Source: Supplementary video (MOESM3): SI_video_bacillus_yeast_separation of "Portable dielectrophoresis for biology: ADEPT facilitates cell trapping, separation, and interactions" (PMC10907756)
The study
The authors built a compact signal generator that drives six microelectrodes independently (frequency, phase, amplitude) and test it for handling cells. In dielectrophoresis, a non-uniform electric field can move cells towards electrodes (positive) or away from them (negative), depending on cell type and frequency.

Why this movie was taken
It is the test on two cell types. A mixture of live baker's yeast (Saccharomyces cerevisiae) and the bacterium Bacillus subtilis DSM 402 sits on the chip. Single transmitted-light-type greyscale view, no fluorescent marker. The black shapes at the edges are the gold electrodes, labelled with their signal phase (0° or 180°); the zone they enclose is about 100 µm across. Thin grey circles mark cells labelled as attached to the chip. Signals used in this experiment were 10 or 300 kHz at 10 or 20 Vpp, changed during the run. Recorded at about 7 frames per second with a 40x objective; the playback speed and elapsed time are not certain. Scale bar 30 µm.

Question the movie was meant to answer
How does each of the two cell types respond, in position and over time, to the applied field and to changes in its settings?

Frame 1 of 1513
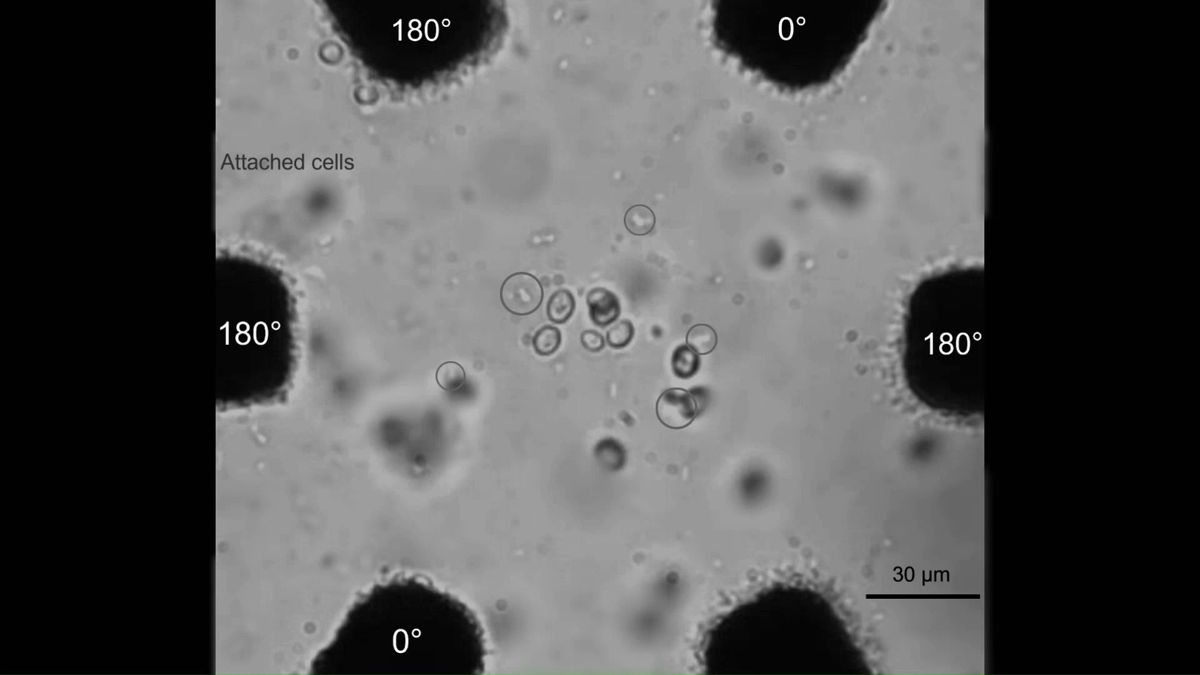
Two microbes with very different electrical structures share this chip. The budding yeasts are ovoid cells several micrometres across, each with a thin insulating membrane inside a polysaccharide wall. *Bacillus subtilis* is a much thinner rod whose thick Gram-positive wall carries fixed charge and mobile counterions. An alternating field polarises both, and its gradient pulls a cell toward the electrodes if it polarises more than the medium, or pushes it toward weak field if less. In other work, intact membranes screen the cytoplasm at low frequency and let the field in as frequency rises, while wall conductance can keep bacteria polarisable at low frequency. Force scales with cell volume, so rods should be pulled more weakly. Changing frequency and voltage therefore tests whether the two types part.

At the start they are still mixed. Several in-focus yeasts lie loosely grouped in the central zone, with small bright rods, probably *Bacillus*, scattered among and around them; one end-to-end pair may be undivided sisters. Blurred bodies are probably yeast or clumps at other heights. Circled cells are stuck, so they can serve as references but not responders. The central yeast group could reflect repulsion from the electrodes or simply settling; one frame cannot show whether the field is on.

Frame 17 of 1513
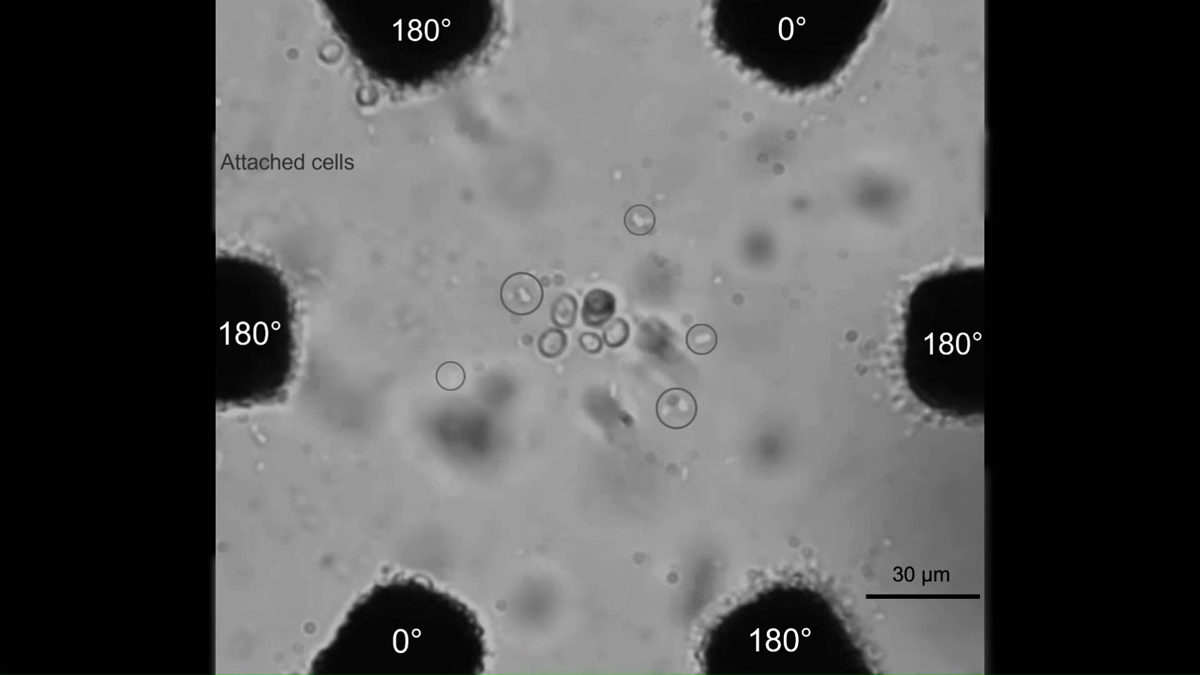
The yeasts have probably just met a field that repels them. At first the suspended cells drifted slowly, mostly the same way, as expected of gentle flow. Then, within about five frames, free yeasts right of and below the central group streaked inward while the blurred clump on the left approached from the other side. The central yeasts also closed up slightly, those at its edges shifting toward each other. Movement from opposite sides rules out simple flow and fits negative dielectrophoresis: intact membranes keep current out, so the cells polarise less than the medium and move to weak field. Several yeasts blurred, through speed and perhaps lifting off the chip. Field-driven fluid flow could contribute.

The circled rods stay put, being stuck. Some unmarked rods also hold position, while the end-to-end pair is lost from view by an untraceable route, so *Bacillus*'s response is still open.

The yeasts overlapping two circles moved away, so they were not the attached cells.

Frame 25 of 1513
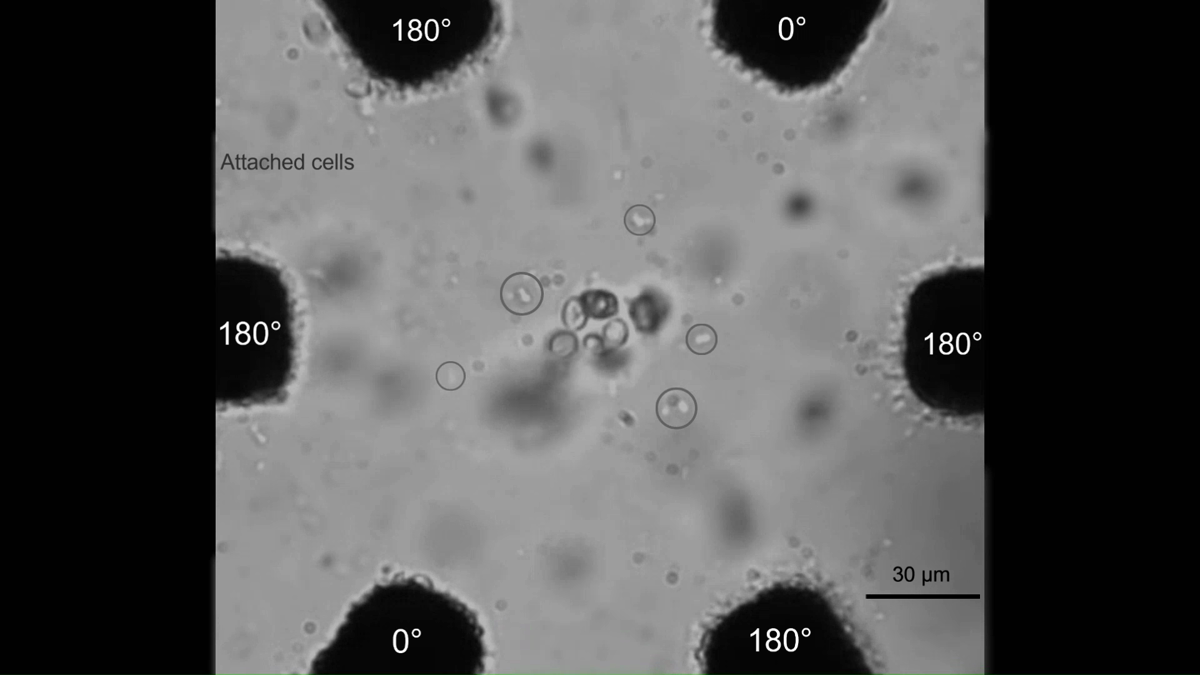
The fast phase of the yeast response is over, and the cells near the centre are now settling into a tighter cluster. The two yeasts that streaked inward slowed almost at once. One crept up against the group and the other stopped beside it, becoming sharper, probably as it sank toward the chip. Such slowing fits yeasts reaching weak field, where the dielectrophoretic force fades. The darkest central yeast also turned its long axis sideways, perhaps through field torque or contact with neighbours.

Most out-of-focus yeasts instead drifted together up and to the right, some away from the centre, so flow dominates at their height. The left clump travels the same way, so its approach was weaker evidence for repulsion than I said; the two inward streaks still oppose that drift. Two yeasts beside the upper-left electrode shifted outward along its edge, which simple central trapping does not explain.

The marked rods and some unmarked ones hold position. A faint thin rod above the cluster may be free *Bacillus*, too tentatively identified to interpret.

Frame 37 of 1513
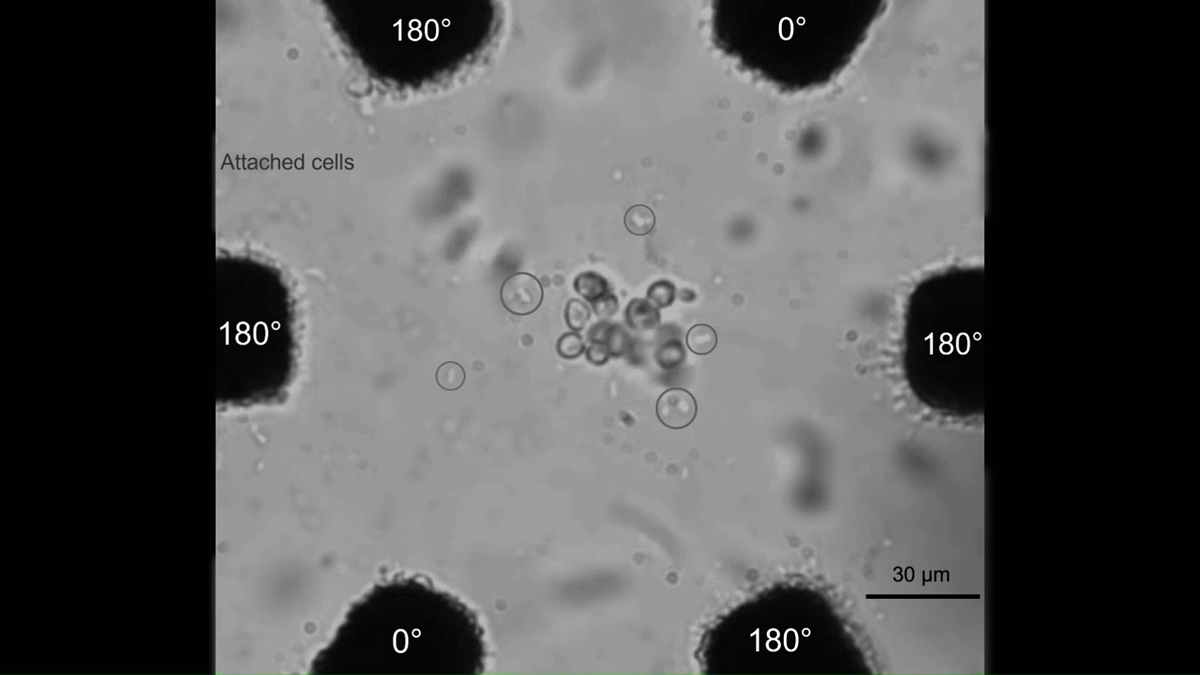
The centre is now capturing yeast. The blurred clump below the group moved in, slowed as it reached the middle and broke up into individual cells, several sharpening as they came down toward the focal plane. The cluster roughly doubled to about a dozen cells. Neighbouring out-of-focus yeasts kept travelling, those on the right outward, so drift alone does not explain the arrest. Weak-field trapping by negative dielectrophoresis probably does, helped by contact and slower flow near the chip, and this restores some weight to the clump as evidence.

The cluster also widened, as overlapping yeasts slid apart into a loose layer. The darkest central "cell" separated into two, so its apparent turn last time was probably two cells shifting. One yeast left the upper-left electrode's edge; another stayed.

The marked rods did not move. A small body beside the upper-right yeast could be a bud, a small yeast or *Bacillus*, so free bacteria remain unread.

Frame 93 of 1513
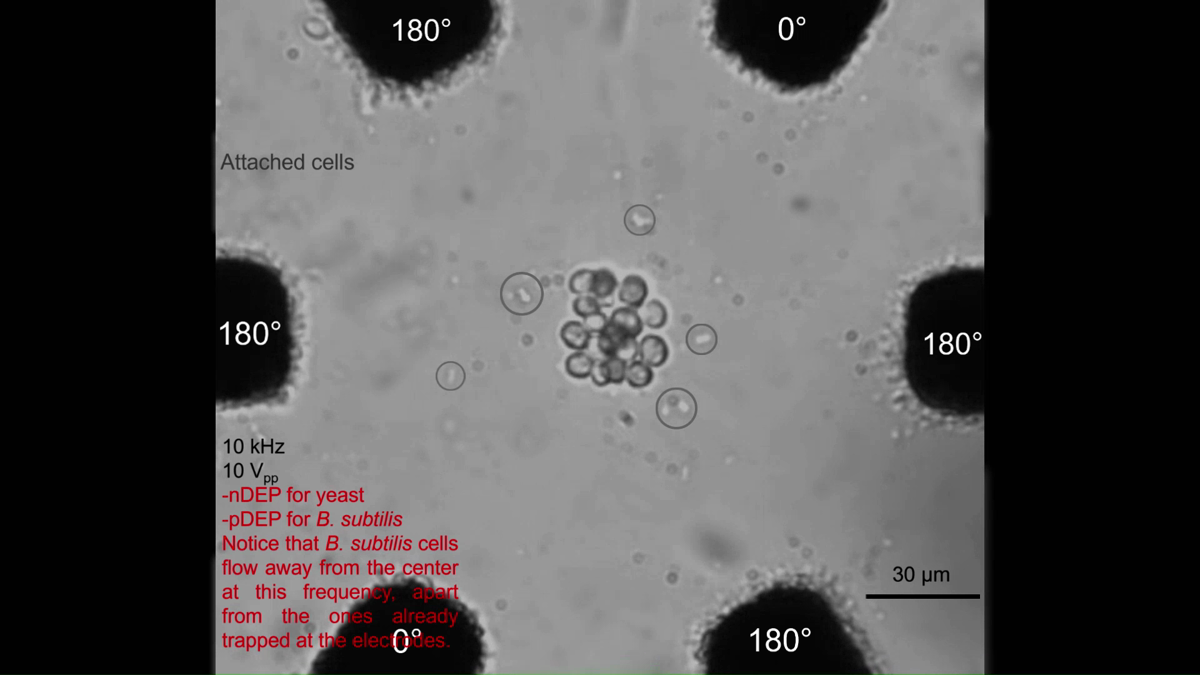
The yeasts are now packing into the field minimum. More cells reached the group from the upper left and, at the same time, from the upper right, where one yeast crossed inward as it came into focus. Convergence from opposing sides supports trapping over drift. The loose, elongated layer then shrank into a compact cluster, its middle darkening as cells overlapped, so some yeasts probably climbed over others rather than leaving. Near-field dipole interactions may help, but the background trap probably sets the shape. Other blurred yeasts still escaped outward past the upper-right electrode, probably too high to be held.

The authors' caption, which appears about 50 frames after the yeasts first responded, gives 10 kHz, 10 Vpp, with negative dielectrophoresis for yeast and positive for *Bacillus*, which fits the insulating-membrane explanation. They say the bacteria leave the centre, and one thin, faint rod does: it leaves the cluster's upper right flank near frame 55 and runs toward the right electrode at about 25 µm/s (nominal 7 frames per second), against the incoming yeasts, then turns along the electrode gap and is lost before reaching metal. It is probably *Bacillus*, and attraction or outward flow could carry it. The small body stuck to the upper-right yeast travels inward with that yeast, so it is more likely a bud or an adhering cell. Fine projections fringing the electrodes may be the rods the authors call already trapped; the circled cells stay stuck.

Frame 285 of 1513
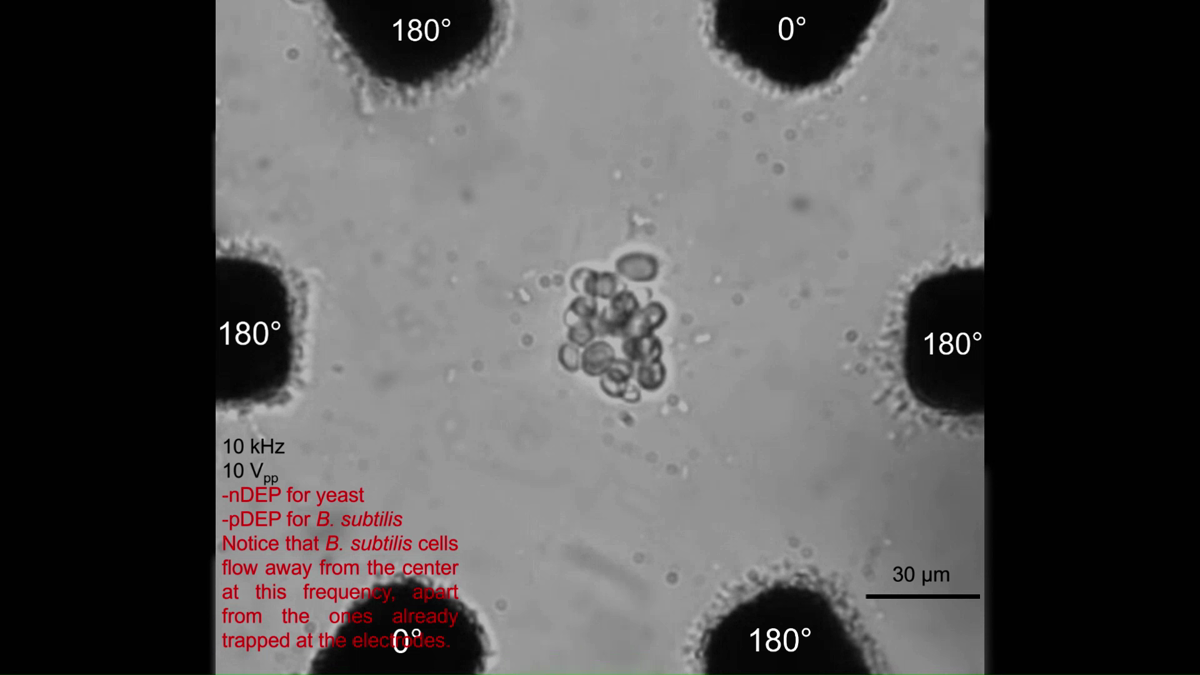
The trap is still recruiting yeast, so the cluster grows by capture rather than division: budding takes over an hour, and several cells were added within what is probably under a minute. First, two yeasts came in along the right flank and merged with the group. Later a blurred pair appeared above it, and the top edge then gained cells. A large ovoid yeast now lies there, perhaps a bigger cell or one slightly above focus. The cells keep exchanging places and overlapping, so the field probably holds them loosely, without firm adhesion. The group as a whole also turns slowly counterclockwise, by roughly an eighth of a circle, so a weak torque or circulating flow accompanies the trapping even at this setting. Other blurred yeasts still stream past, probably too high to be held. A yeast that lay beside the upper-left electrode has slid outward along its edge and out of view.

*Bacillus* evidence improves modestly: the fringes look denser on several electrodes, as expected if positively polarised rods collect in strong field, though no rod can be followed there and a focus change could contribute. The formerly circled rods remain attached, but the upper one now looks branched, perhaps because another rod joined it.

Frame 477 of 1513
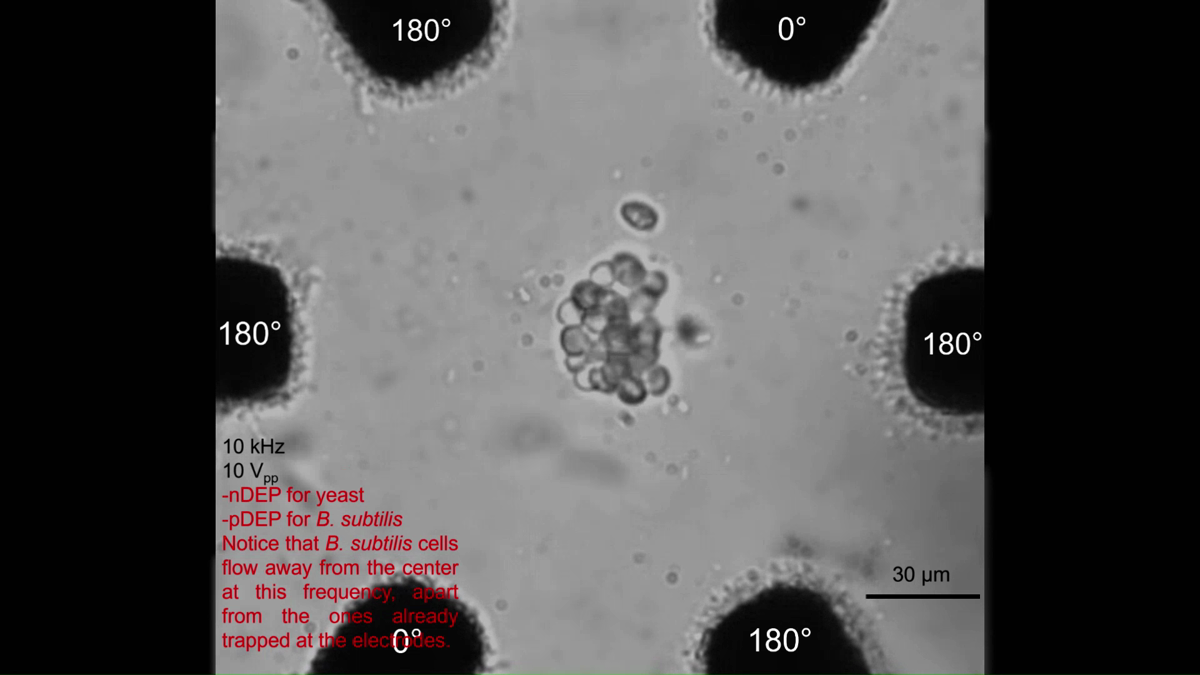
The trap is now stacking yeast upward as well as outward. With setting and force direction unchanged, new cells keep arriving at the same field minimum. The large ovoid yeast was taken into the top of the group first. A single yeast then appeared below, and later several lined up above, some blurred. Soon only one of these remained apart, while the cluster had become broader and darker in the middle, so most probably joined it. Overlap suggests a loose second layer, as expected if the trap pulls cells inward once the floor is occupied. The line above could be a shared flow path or dipole attraction between neighbours. Meanwhile the group has turned counterclockwise by about a further fifth of a circle, so the weak circulation persists while cells are added.

Blurred yeasts elsewhere still pass by, so capture remains incomplete. Several small rods beside the cluster stayed put despite jostling, which supports attachment. The electrode fringes persist and thicken slightly, the right one from about 8 to 9 µm, but no rod can be followed there. The branched body above the group became indistinct as yeasts arrived, so my joining-rod idea remains unconfirmed.

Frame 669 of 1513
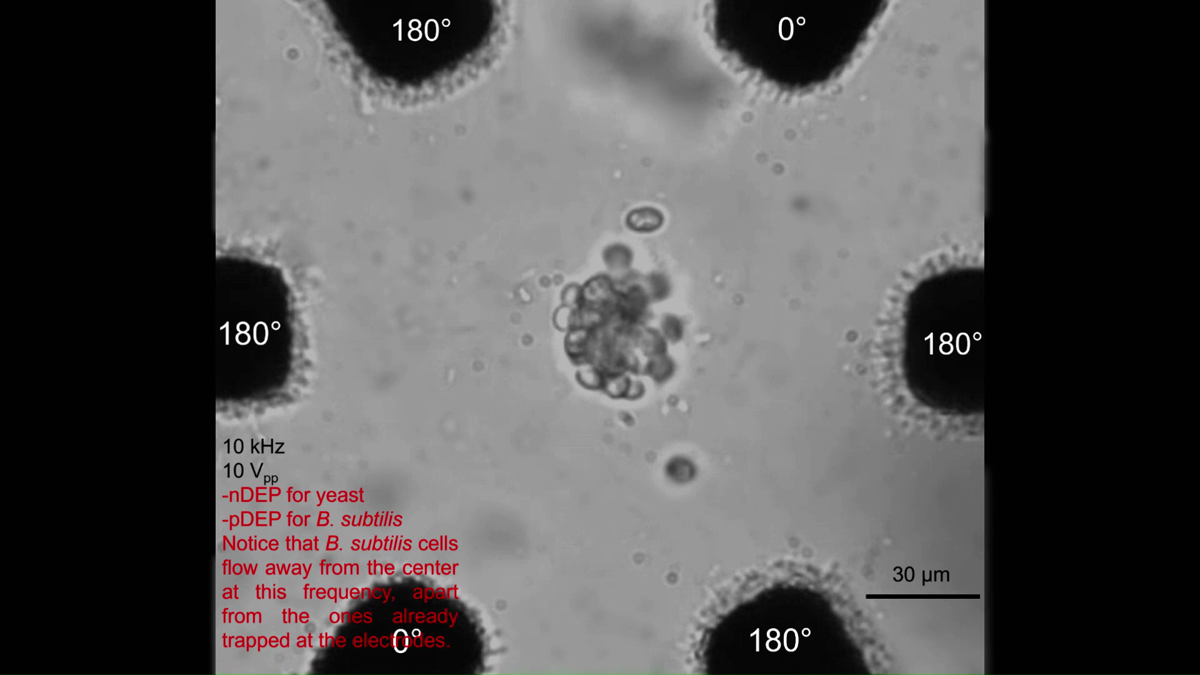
The trap is now adding yeast mainly in height, with the setting unchanged. The dark yeast at the cluster's right flank was taken in first, and another blurred cell below that flank then disappeared, probably captured too. The cells next packed into a rounder group. Later, blurred yeasts gathered along its right and upper edges while the left rim stayed sharp, so these cells probably sit higher, rather than the focus having changed. The footprint barely grew, consistent with arrivals riding onto an occupied floor. A further yeast has appeared below.

The lone yeast above resists capture and spins. Its long axis turns steadily counterclockwise through about seven full turns in this interval, roughly one every 27 frames (about 4 s nominally), while it shifts slightly outward and then returns. It spins almost in place beside the stuck rod-like body, so it is not aligned by the field or firmly tethered; local torque or shear in the flow could turn it. In other work human cells also spin in fields that do not rotate, attributed to electrothermal flow (PMC3988152). The cluster turns the same way, far more slowly.

A large blurred mass, probably a high yeast clump, lingers between the upper electrodes. The electrode fringes thicken only slightly, compatible with slow collection of *Bacillus*.

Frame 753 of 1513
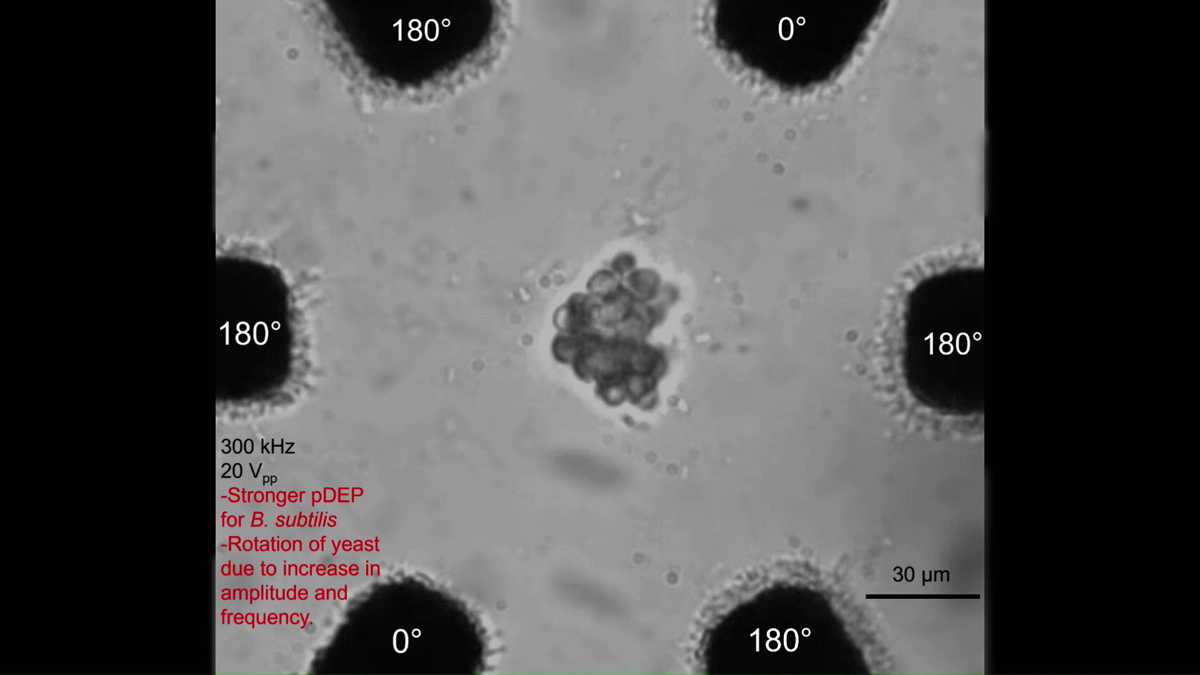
The trap takes in its largest delivery so far. The high yeast clump descended toward the centre, reached the cluster's upper edge and broke into resolvable cells as it came into focus, so even high material can be captured. The yeast below also joined. The lone yeast above went on spinning until the clump reached it and was then carried into the group with the arrivals; the stuck body beneath it remained, so firm tethering is now unlikely. The elongated pile then compacted.

The label has just changed to 300 kHz, 20 Vpp, yet the yeasts and the electrode fringes show no change at that moment. In other work, higher frequency lets current bypass the membrane and weakens or reverses yeast repulsion; doubling voltage quadruples the force otherwise. Either repulsion still holds, or the label runs ahead of the signal, as the first label ran behind it. The authors report rotation of yeast at this setting, but the lone yeast was already spinning at 10 kHz, 10 Vpp. Smeared bodies below are probably fast, out-of-focus yeasts.

Since the clump arrived, faint thin rods have been sweeping past the cluster's upper flank and outward toward the upper-right electrode, at something like 20–25 µm/s nominally. They are probably free *Bacillus* brought in or loosened with the clump; flow or attraction could carry them.

